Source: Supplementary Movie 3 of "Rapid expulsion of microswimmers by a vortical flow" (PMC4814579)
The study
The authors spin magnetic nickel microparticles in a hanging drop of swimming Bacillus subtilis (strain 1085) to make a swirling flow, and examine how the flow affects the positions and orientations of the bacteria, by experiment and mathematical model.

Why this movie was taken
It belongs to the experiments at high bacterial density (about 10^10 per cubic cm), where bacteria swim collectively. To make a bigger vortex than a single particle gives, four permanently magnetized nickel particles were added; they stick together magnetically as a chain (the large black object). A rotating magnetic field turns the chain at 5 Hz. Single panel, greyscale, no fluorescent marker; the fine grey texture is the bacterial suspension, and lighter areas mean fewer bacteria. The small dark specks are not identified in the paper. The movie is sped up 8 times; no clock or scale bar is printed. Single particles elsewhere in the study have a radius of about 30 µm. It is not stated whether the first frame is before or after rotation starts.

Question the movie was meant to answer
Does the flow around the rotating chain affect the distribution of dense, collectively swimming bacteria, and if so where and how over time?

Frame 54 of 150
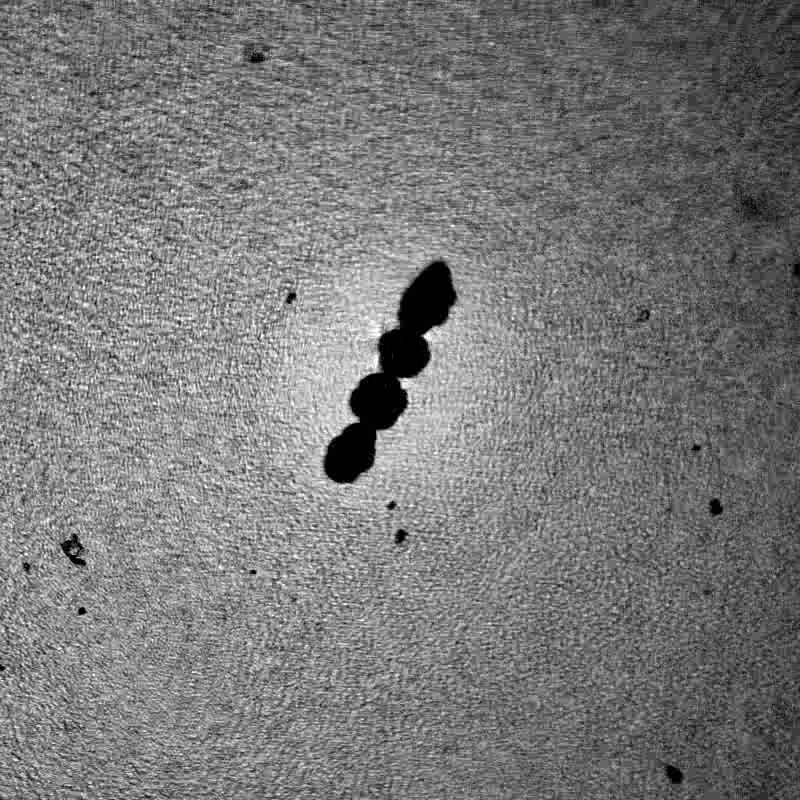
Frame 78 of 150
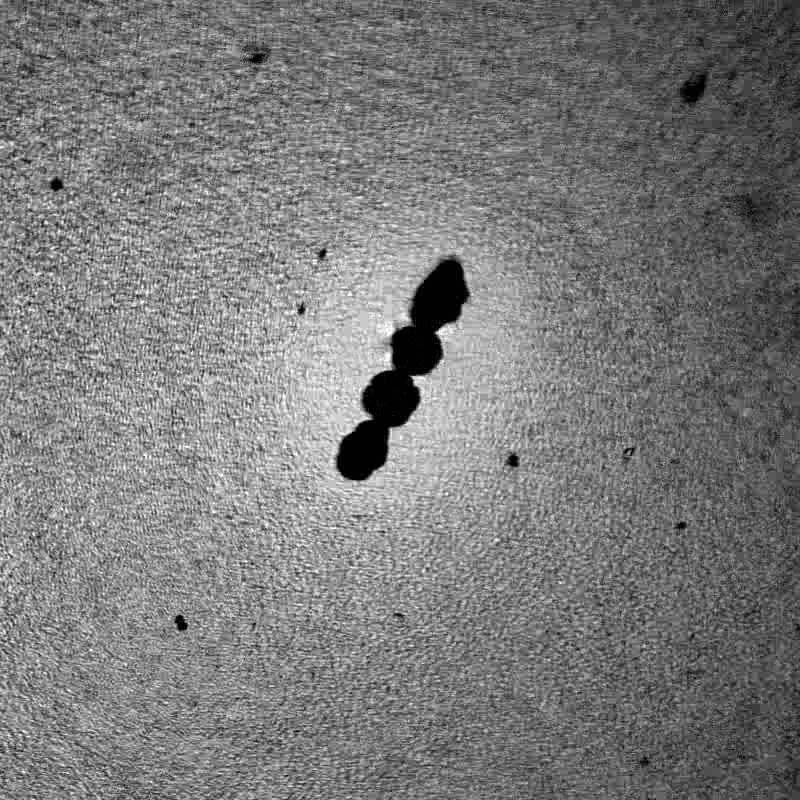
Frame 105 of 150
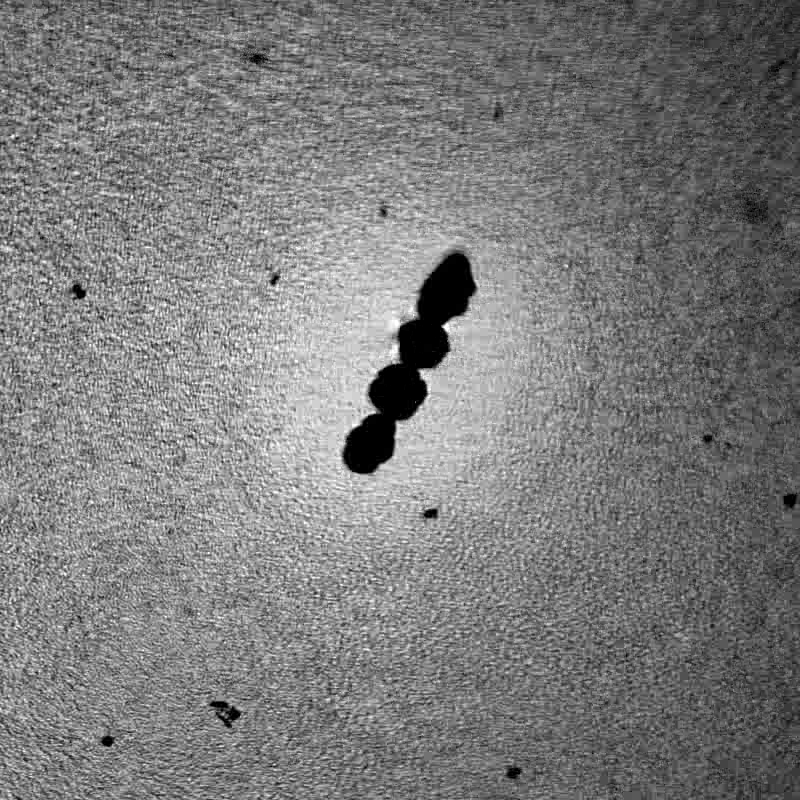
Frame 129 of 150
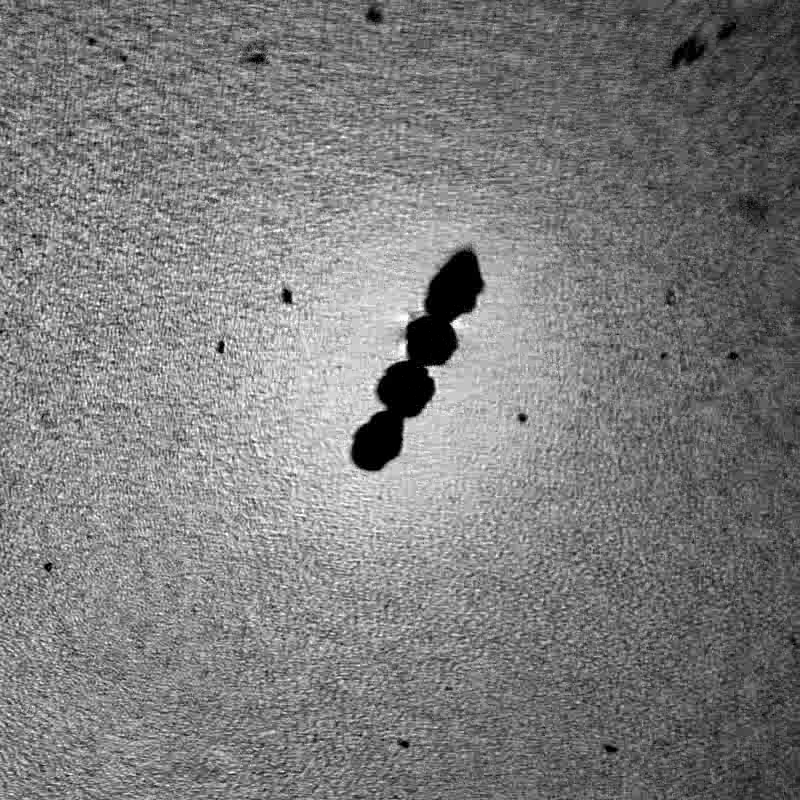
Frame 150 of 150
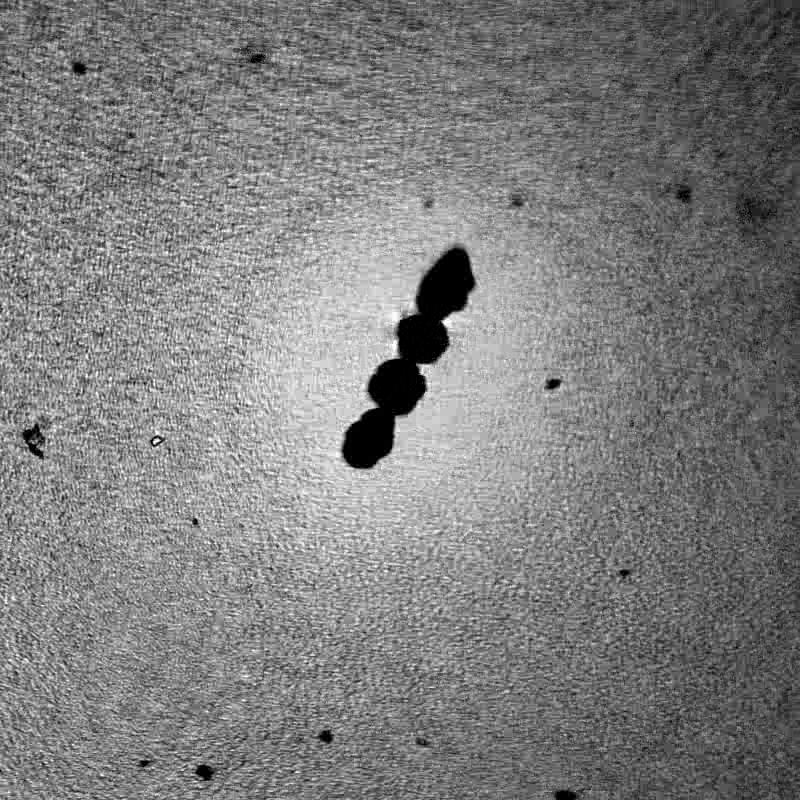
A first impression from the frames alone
The depletion front appears to overtake non-swimming specks instead of carrying them outward. Specks recur in similar orbits: about 65 and 88 panel pixels from the centre in frame 30, 63 and 78 in frame 54, 67 and 78 in frame 73, 68 and 79 in frame 107, and 69 and 74 in frame 150 (about 2.6 µm per pixel, scaled by particle size). Over the same time the bacterial edge moves from inside these orbits (about 125 µm at frame 54) to around or beyond them (about 190 µm). If the specks are passive and at the cells' depth, this is an internal control: the flow keeps debris circling while swimmers leave, so the clearing needs motility. Individual identity between sampled frames is not proven.

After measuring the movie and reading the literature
Clearing front passes some, not all, specks
Around a spinning magnetic chain, the edge of the zone emptied of bacteria moved outward while one of three tracked specks kept its distance and one drifted inward, but the third drifted outward much like the edge, so the specks are only a weak control for the paper's conclusion that clearing needs swimming.

A chain of nickel particles spinning in a dense drop of Bacillus subtilis clears the bacteria around it. The first reader thought that dark specks kept fixed orbits while the cleared edge passed them, and offered this as an internal control showing that only swimmers leave.

First, the limits. Only three specks lie where they can test the idea, all in one recording. One of the three does not behave as claimed. How many are overtaken, one, two or three, depends on the brightness level used for the edge. Whether the specks lie at the depth of the imaged cells could not be established: my texture test gave no usable signal.

What is seen is still clear. The three specks are persistent objects, linked through 135-137 of 137 frames; dropping size or radius from the linking, or running time backwards, gave the same tracks. The real-time version of the same recording agrees. Speck B stays near 138 px. Speck C drifts inward from 186 to 155 px. Speck A drifts outward from 111 to 190 px. Their orbital speeds change in the matching sense. The edge moves outward at every level tried, for example from 97 to 179 px at half-level, while 2 of 3 specks do not. The still frames mixed three tracks and suggested fixed orbits.

As to mechanism, a single outward flow shared by cells and all specks is ruled out by B and C, if they are at the cells' depth. That favours swimming as the cause but does not test it. A shows that something probably not swimming can move outward as fast as the edge. Weak three-dimensional circulation is a plausible reason, not a tested one.

Stronger controls already exist. In my measurements, living cells at low density near a single particle thinned by about 80% at two radii and killed cells by about 23%, with slight enrichment of killed cells farther out, so the killed cells were not perfectly even. One passive sphere among them followed an eccentric orbit without evident net drift over a few turns. The paper reports that killed cells stay uniform and that passive particles should show no effect, and plots the moving edge in Fig. 2. It does not track the specks. A later paper mixed living and dead cells in one sample and found that only living ones redistribute.

Verdict: partly confirmed, conclusion already known, and the specks add modest, imperfect support. Cell-sized beads or dead cells in the dense chain experiment would decide.

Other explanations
1. Secondary flow contributes much of the clearing (about 15%). For: A; the slight redistribution of killed cells; the paper says flow near the chain is not truly two-dimensional. Against: B and C; killed cells clear far less than living ones, though with one particle at low density.
2. Specks sit at another depth, or are heavy or magnetic, so they say nothing about fluid at cell depth (about 35%; this limits the control and can hold together with any explanation). For: they are larger and darker than cells and drift in different directions. Against: a shared angular-speed curve, which does not fix their depth relative to the cells. My texture-correlation test failed: weak peaks, mostly a near-stationary signal of about -4.5° that may be fixed background or compression.
3. Identity swaps (under 3%): rejected by area-free, radius-free and backward tracking.
4. Rotation-centre error (under 5%): angular speed changes in the matching sense.
5. A fixed optical halo of the chain (under 5%): the normalised profile is flat before rotation and the halo grows.

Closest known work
PMC4814579 (source, opened): same conclusion from killed cells, in a separate low-density, single-particle experiment.
PMC5883006 (opened at passages; cites the source paper): live and dead Bacillus subtilis mixed in one sample around a spinning particle; live cells redistribute, dead cells stay uniform. This is the nearest and a much stronger internal control; it uses far faster rotation (400 Hz shown) and studies the droplet under the particle.
PMC9728977 (opened at passages): swimmers spiral out of, or are trapped in, driven vortices; different geometry and no debris comparison.
PMC8989315 (abstract only): clustering of motile and non-motile particles in flows; no rotating particle.
Left as new: only the three speck tracks against the front in the dense chain experiment.

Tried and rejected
A permissive dark-spot detector was swamped by bacterial texture; thresholds were raised. The chain centroid wobbles at the rotation phase, so a phase regression gave the centre. Whole-turn aliasing is unlikely: steps shrink as expected at Movie 4's finer sampling. A depth test by comparing bacterial texture rotation with the specks failed and counts for neither side. The 4.5 R bin of Movie 1 was discarded because a '10x faster' caption lies there. My earlier statement that A is never overtaken holds only at the 50% level. Searches found no paper tracking debris against this front.

